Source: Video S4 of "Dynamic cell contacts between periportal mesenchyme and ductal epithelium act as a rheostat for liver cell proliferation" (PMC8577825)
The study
The authors grow ductal (bile duct lining) cells from adult mouse liver as 3D organoids together with SCA1+ mesenchymal cells, which lie around the ducts in the liver, and ask how the mesenchymal cells affect the ductal cells.

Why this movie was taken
Both cell types, first expanded in culture, were enclosed together in agarose microgels with a microfluidic device, then embedded in Matrigel in mesenchymal medium without the organoid growth factor cocktail. Individual organoids, touched or not touched by mesenchymal cells, were filmed from day 4-5 after seeding; this one is contacted. Ductal cells have green nuclei (nuclear GFP), mesenchymal cells red nuclei (nuclear tdTomato). Panels appear to be brightfield (left), green and red fluorescence (middle) and their overlay (right). Frames are 15 min apart; the printed clock runs from 00:00 to 09:45 (h:min). Confocal time-lapse; which of the two microscopes described was used is not stated. No scale bar.

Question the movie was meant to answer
What happens over time to the shape, size and cells of a ductal organoid in contact with mesenchymal cells?

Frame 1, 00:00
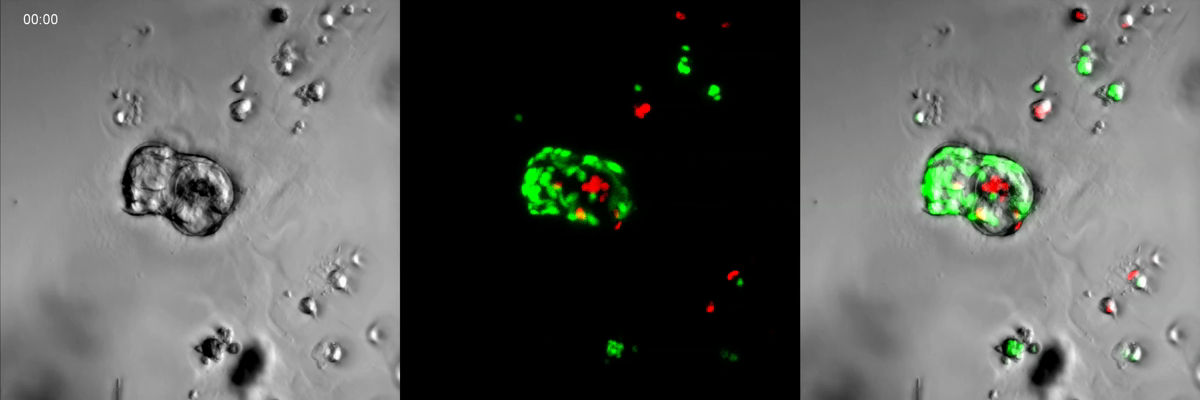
The ductal cells have built a hollow epithelial organoid. In bile duct epithelium, polarised cells face a sealed lumen with their apical side and rest their basal side on matrix. Ductal cysts generally enlarge as the cells divide and move ions and water into the lumen, whose pressure stretches the wall. In the liver, SCA1+ mesenchymal cells sit just outside this epithelium, where they can act through secreted factors or direct contact. Because the medium lacks the organoid growth cocktail, this epithelium probably depends on mesenchymal signals, and the movie asks what contact does to its growth and integrity.

The organoid now has two joined lobes. In one, GFP nuclei crowd together, suggesting a thicker, more compact epithelium; in the other, they are spaced along a smooth, curved wall around a clearer space, as expected of a thinner, inflated cyst. A few tdTomato nuclei lie at the wall of the inflated lobe, consistent with basal contact. A larger tdTomato cluster coincides with dark material over the lumen: these mesenchymal cells may be trapped inside, possibly dying, or lie above or below it, and this view cannot decide. Places where the two markers overlap probably reflect stacked nuclei, though engulfed debris is possible. Single cells and small clusters of both types nearby have not formed obvious cysts.

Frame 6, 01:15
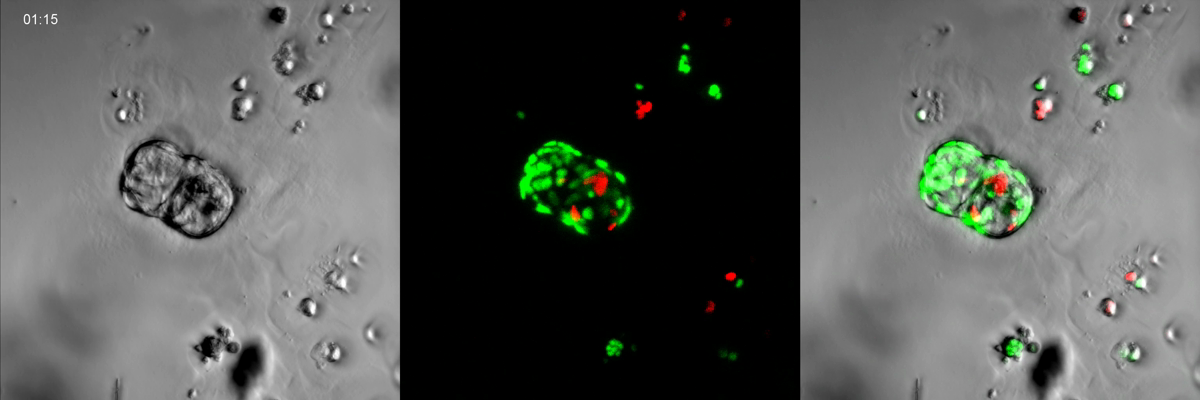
The compact lobe is inflating. Its flattened, angular outline bulges steadily into a smooth dome, while GFP nuclei that were crowded together spread out, the outer ones lying as thin, elongated profiles along the wall. This suggests that this lobe was a partly collapsed cyst rather than the thick, compact epithelium I proposed earlier. Rounding within about an hour is too fast for cell division to explain easily. More likely, ductal cells are driving ions and water into the lumen, and pressure is stretching the wall. The neighbouring lobe does not clearly grow with it and now looks darker and more folded inside, so fluid may instead be moving between connected lumens, although tilting of the organoid could contribute.

The mesenchymal cells keep their contacts: tdTomato nuclei remain at the wall, and the larger cluster, still over the lumen, only changes shape. So far, contact has not prevented ductal expansion, and nothing shows ductal cells being lost.

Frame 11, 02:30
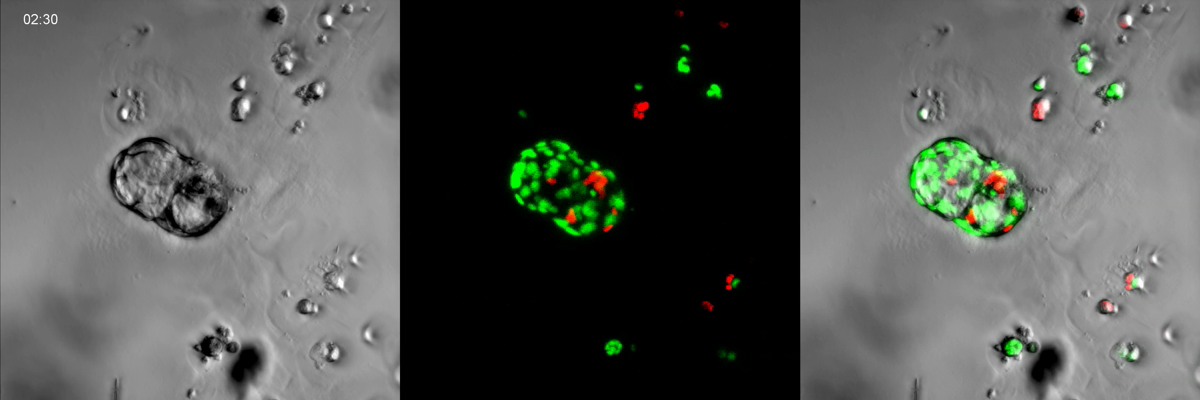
The ductal epithelium is still spreading in the first lobe, but more slowly than before. Its wall stays smoothly domed and its GFP nuclei separate further, as expected if fluid pressure is stretching a single cell layer. The whole organoid barely lengthens. Instead it shifts toward the first lobe's side while nearby cells stay put, so the movement belongs to the organoid rather than the stage. Rolling, uneven swelling or pulling by mesenchymal cells could each cause this.

In the second lobe, more GFP nuclei become distinct across its face. This probably means that its wall has moved into the focal plane, since so many divisions in 75 minutes are unlikely. Such tilting leaves fluid transfer between the lobes unproven.

The mesenchymal cells remain associated with the second lobe. In the first, a small tdTomato signal that overlapped GFP now appears mostly separate, favouring stacked nuclei over engulfed debris there. Contact still produces no visible ductal loss or collapse.

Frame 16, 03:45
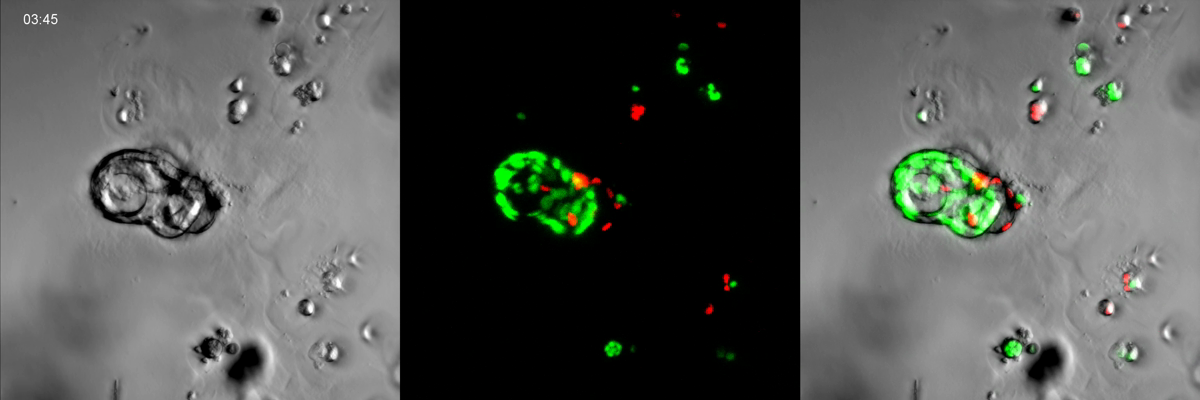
The ductal epithelium is pulling back from the second lobe's outer pole, slowly at first and mostly in the last 30 minutes. GFP nuclei withdraw toward the first lobe, while several tdTomato nuclei and at least one GFP nucleus stay almost fixed, opening a gap. A faint outline still spans it in brightfield, perhaps basement membrane, mesenchymal cell bodies or the old matrix boundary. The larger tdTomato cluster instead travels with the epithelium after a nucleus separates from it, so contact is lost only in part.

This argues against the whole organoid simply rolling. Ductal contraction, weakened adhesion at that pole or lost luminal pressure could each cause it, and mesenchymal tension might contribute.

GFP nuclei also crowd into a nearly continuous rim around the first lobe, and rings appear inside its outline. Its wall may be thickening or folding inward, although a focal shift could contribute. The lobe's outline still advances outward, so collapse is not established.

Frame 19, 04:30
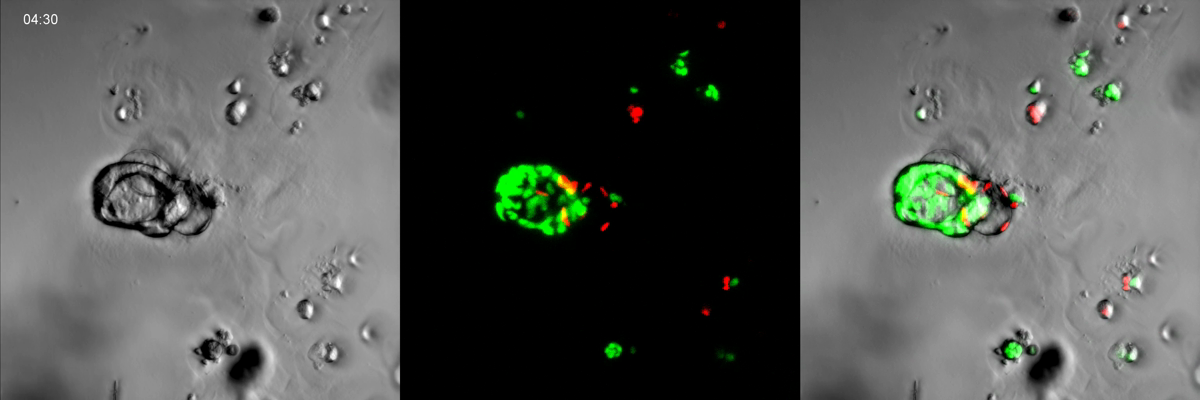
The ductal epithelium is partly collapsing, which probably means it has lost luminal pressure. Most shrinkage comes in the first 15 minutes, when GFP nuclei draw inward from both ends at once; the outer end of the first lobe then pushes part of the way back out. The two lobes merge into a shorter, rounder body with a smaller inner contour, while its nuclei pack into a thick rim. Loss on this timescale fits fluid leaking through a breach, with elastic recoil or actomyosin contraction closing the wall, better than cell death, since GFP nuclei crowd rather than clearly disappear. No breach is visible.

Empty outlines remain beyond the second lobe and now beside the first, suggesting that the epithelium has pulled away from its matrix or basement membrane. Several tdTomato nuclei stay at the vacated boundary, while others stay with the shrinking wall, flattened or overlapping GFP. Mesenchymal pulling could have triggered the leak, but this remains a guess.

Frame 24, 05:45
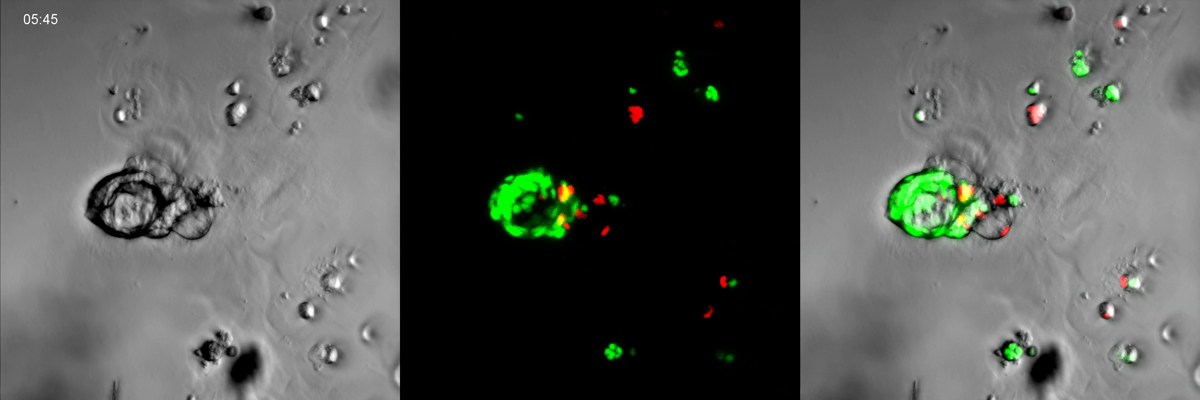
The ductal epithelium has stopped its rapid collapse and is slowly reorganising without clearly reinflating. The first lobe's outer end creeps outward, yet the organoid hardly widens. Its GFP nuclei remain packed in a thick rim, with a second arc emerging inside it. The wall is probably folded or crowded because too much epithelium now surrounds too little lumen, although an overlying wall coming into focus could look similar. Lasting crowding suggests that any leak has not been fully repaired or that contraction persists.

The first lobe becomes rounder and more distinct from the second lobe's remnant, so the lobes had not fully merged. Two tdTomato clusters lie near their junction and might constrict it, but no pulling is visible. In the remnant, GFP looks weak and diffuse, through defocus or early cell loss. At the abandoned boundary, two elongated tdTomato nuclei gather into one compact mass, perhaps as mesenchymal cells lose tension; another tdTomato nucleus stays at the retracted edge.

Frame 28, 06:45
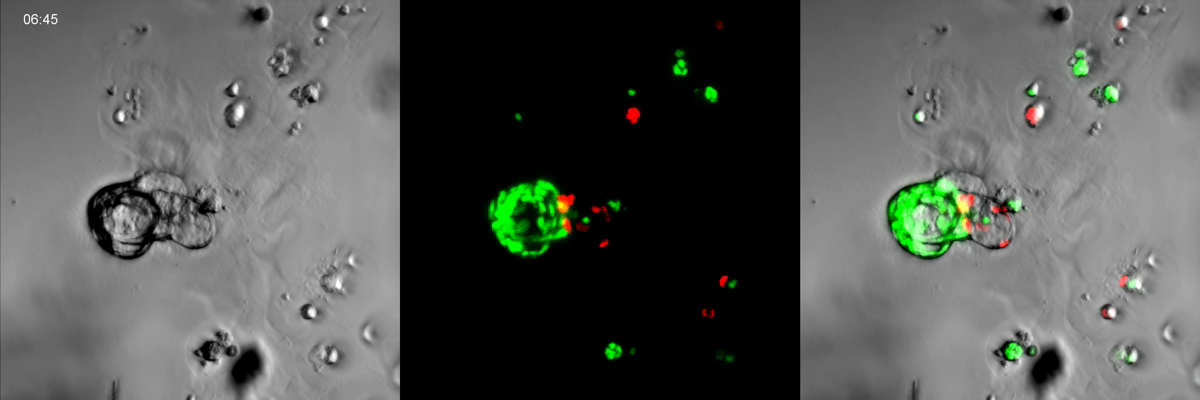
The ductal epithelium is changing shape without regaining size. One side of the first lobe bulges steadily outward and its GFP nuclei there become thin, well-separated profiles, consistent with local stretching by luminal pressure. The opposite side moves the same way, though by less, and the area covered by GFP stays within a few percent of its 05:45 value. The lobe is therefore mainly shifting or swinging around its attached end, with fluid perhaps redistributed inside it; rolling or a focal change could contribute.

Toward the second lobe, GFP nuclei line up in a straighter edge with a second row inside. This edge may be closing off the retracted end, but a seal cannot be seen. The weak GFP of the second lobe's remnant nearly disappears, leaving one small, round GFP nucleus outside the edge. The other ductal cells there may have been drawn in, left focus or been lost. Beyond the edge, smooth, pale outlines enlarge and become clearer, as if fluid fills the space that the epithelium left, bounded by matrix or by thin mesenchymal cells.

The tdTomato clusters stay along this edge, where their overlap with GFP decreases, favouring stacked nuclei. At the abandoned boundary, the compact tdTomato mass separates again within 15 minutes, weakening my idea that those cells had lost tension.

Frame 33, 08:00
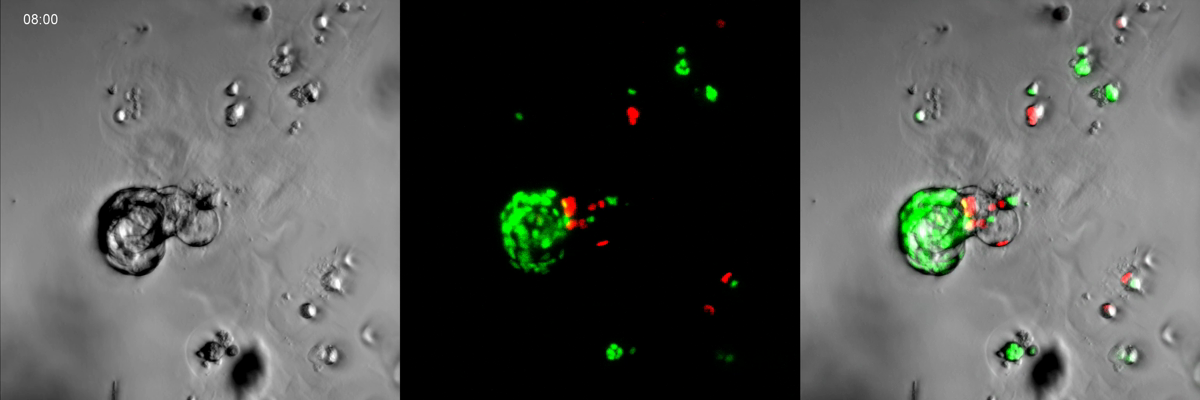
The ductal epithelium is still changing shape rather than reinflating, and its lumen is probably becoming less open. The bulging side of the first lobe keeps pushing outward, with its thin GFP nuclei spreading further, but the opposite side flattens and follows. The outer end then draws steadily toward the mesenchymal clusters. The lobe therefore lengthens in one direction and narrows in the other, with its area slightly smaller by 08:00. Redistributed fluid, local contraction or slow rolling could explain this.

GFP nuclei now fill much of the dark centre, and the clear inner contour becomes wrinkled and indistinct. The wall may be folding into the lumen, although its near or far face coming into focus would look similar. The organoid's total GFP falls by about a sixth while isolated ductal cells nearby keep theirs, so some ductal nuclei have left the focal plane, are hidden by others, or are losing their marker.

The two tdTomato clusters join into a nearly continuous band along the retracted edge and hardly move toward the approaching outer end. They could be anchoring that edge, but active pulling is not shown. Beyond it, the outline beside the first lobe shrinks, while the one left by the second lobe becomes a round, clear sac. A flattened tdTomato nucleus lies in its wall, which suggests that mesenchymal cells form at least part of that wall.

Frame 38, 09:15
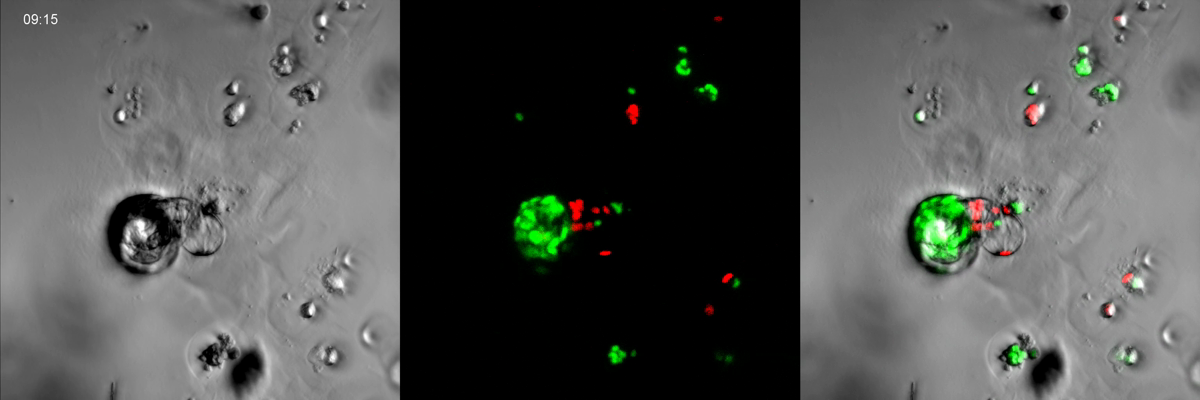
The ductal epithelium is contracting again into a compact, rounder body. Its GFP area falls by about a third in 75 minutes, a loss similar to the first collapse but without one abrupt step. The first lobe's outer end keeps drawing toward the mesenchymal side, and its GFP nuclei pack into a smaller mass with fewer separable profiles, consistent with further loss of luminal space and a folded or thickened wall. Overlying wall in focus could exaggerate this.

On the formerly bulging side, thin GFP nuclei fade almost in place while the main mass withdraws, leaving a pale crescent inside the brightfield outline. The outline therefore shrinks less than the GFP mass. Total GFP drops by more than a quarter, far more than in isolated ductal cells nearby, so simple crowding cannot account for all of the change. Ductal cells may have left the focal plane or be dying, or the epithelium may have peeled from its boundary as at the second lobe; the thickening dark rim fits either a steeper ball or a focal shift, and fading alone does not prove death.

The mesenchymal clusters drift slightly away from the epithelium, in the direction in which its outer end is moving, while its near edge hardly advances. Their GFP overlap disappears, so contact at the retracted edge seems to be loosening. This does not show whether they pull. A faint tdTomato signal persists within the GFP mass, at unknown depth.

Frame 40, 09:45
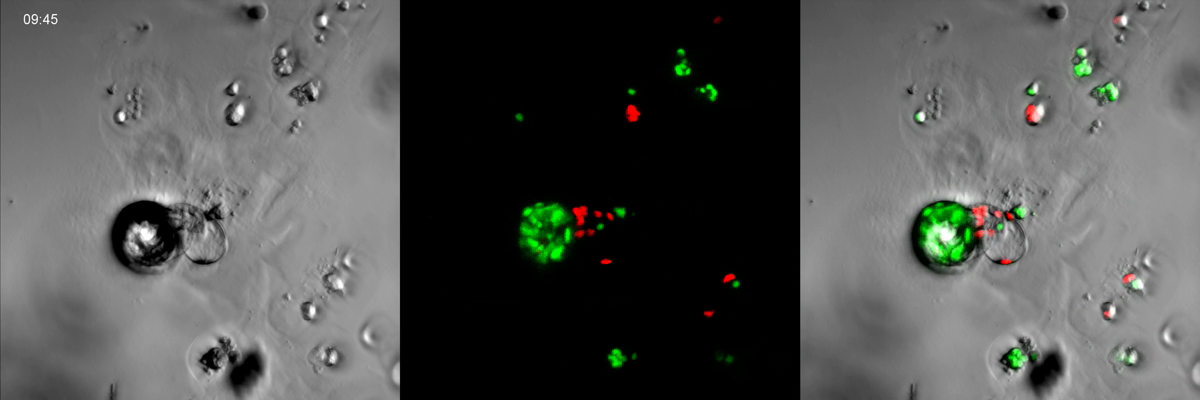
The ductal epithelium is settling into a compact ball, as the second contraction slows. Its GFP mass shrinks by only about a tenth, while the brightfield outline rounds up and the pale crescent narrows, with the last faint GFP nucleus there fading. GFP nuclei become more distinct, with dark gaps between them, so part of the dense packing I described at 09:15 probably came from nuclei overlapping in depth. These gaps could be remaining lumen, but no open cavity is clear. Total GFP is now about half its 06:45 value, whereas isolated ductal cells have lost at most a quarter, so loss of ductal cells is possible, but no nuclear fragmentation within the ball proves death.

The mesenchymal clusters shift slightly in the same direction as the ductal mass despite the small gap between their nuclei. Some nearby matrix moves that way too, so they may be coupled only through the matrix. The clear sac left by the second lobe persists, and the flat tdTomato nucleus in its wall moves with it, as expected if a mesenchymal cell lines or spans the vacated space.

Overall, this contacted organoid inflated, then retracted to about two fifths of its largest GFP area and did not recover. Mesenchymal contact may have driven that, but this movie alone cannot separate it from a spontaneous leak.

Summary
Ductal cells form a sealed epithelium around a lumen, whose size reflects the balance between fluid pressure, wall tension and cell number. SCA1+ mesenchymal cells touch this epithelium and could alter any of these. From 00:00 to about 03:00, the ductal epithelium inflated one lobe of a two-lobed cyst, and its GFP nuclei spread apart. Between about 03:15 and 04:00 the epithelium retracted from the second lobe's outer pole, then shrank abruptly, losing about 30% of its GFP area in 45 minutes and leaving empty outlines and several tdTomato nuclei behind. Such speed, with total GFP unchanged, fits pressure loss through a leak, with recoil or contraction, better than loss by cell death. By 05:45, the remaining nuclei formed a thick, crowded rim, and the lobe changed shape until 08:00 without regaining its size. It then contracted gradually into a compact ball by 09:45, as its total GFP also fell. Mesenchymal clusters stayed beside the retracted edge, although their overlap with GFP was gradually lost. Active mesenchymal pulling was never demonstrated.

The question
Partly answered. This contacted organoid changed from a stretched, two-lobed cyst (02:30) to a crowded, smaller body (05:45) and finally a compact ball without a clear open lumen (09:45), with about two fifths of its largest GFP area. The net shrinkage and the detachment from its former boundary are clear. The fate of its cells is less so: a few ductal and mesenchymal nuclei remain at the vacated site, and total GFP halves after 06:45, beyond the loss in isolated ductal cells. Overlap, focal changes and cell death could each contribute, and no clear division or nuclear breakup was seen in the epithelium. The paper's companion movies support a link to contact: an organoid without visible mesenchymal contact enlarged steadily for 20 hours, while one with a mesenchymal nucleus at its wall also collapsed within 15 minutes and stayed small. The group's protocol likewise reports that contact inhibits ductal growth and that too much mesenchyme leads to collapse or lack of growth [PMC10251150]. These few organoids still do not show that contact caused this collapse.

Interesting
1. The second lobe leaves a smooth outline, visible from about 04:00, that rounds into a clear sac and persists to 09:45. A flat tdTomato nucleus in its wall suggests that mesenchymal cells had wrapped the epithelium and still enclose the space, and a similar sac appears in the companion collapsed organoid. A basement membrane beneath those cells remains possible. The outline is clear, its identity tentative. Laminin staining and a mesenchymal membrane reporter would separate the two.

2. The epithelium shrinks twice, abruptly near 04:00 and gradually after about 07:30. A leak might cause the first, and sustained contraction or cell loss the second. The difference in speed is well supported, the mechanisms only tentatively. The published recipe for this medium contains a ROCK inhibitor [PMC10251150]; if it was present here, strong ROCK-driven actomyosin contraction is less likely. Dextran loaded into the lumen would reveal leakage, and imaging with and without the inhibitor would test contraction.

3. GFP nuclei stay among tdTomato nuclei at the vacated site through 09:45, one group at the outer pole and one small, round nucleus left behind near 06:00. Ductal cells there may hold mesenchymal cells or matrix more strongly than their epithelial neighbours. Confidence is low, because they could have been detached or extruded, and a tiny GFP speck beside the pole may be a nuclear fragment. Membrane reporters, with E-cadherin and caspase-3 staining, would test adhesion and survival.

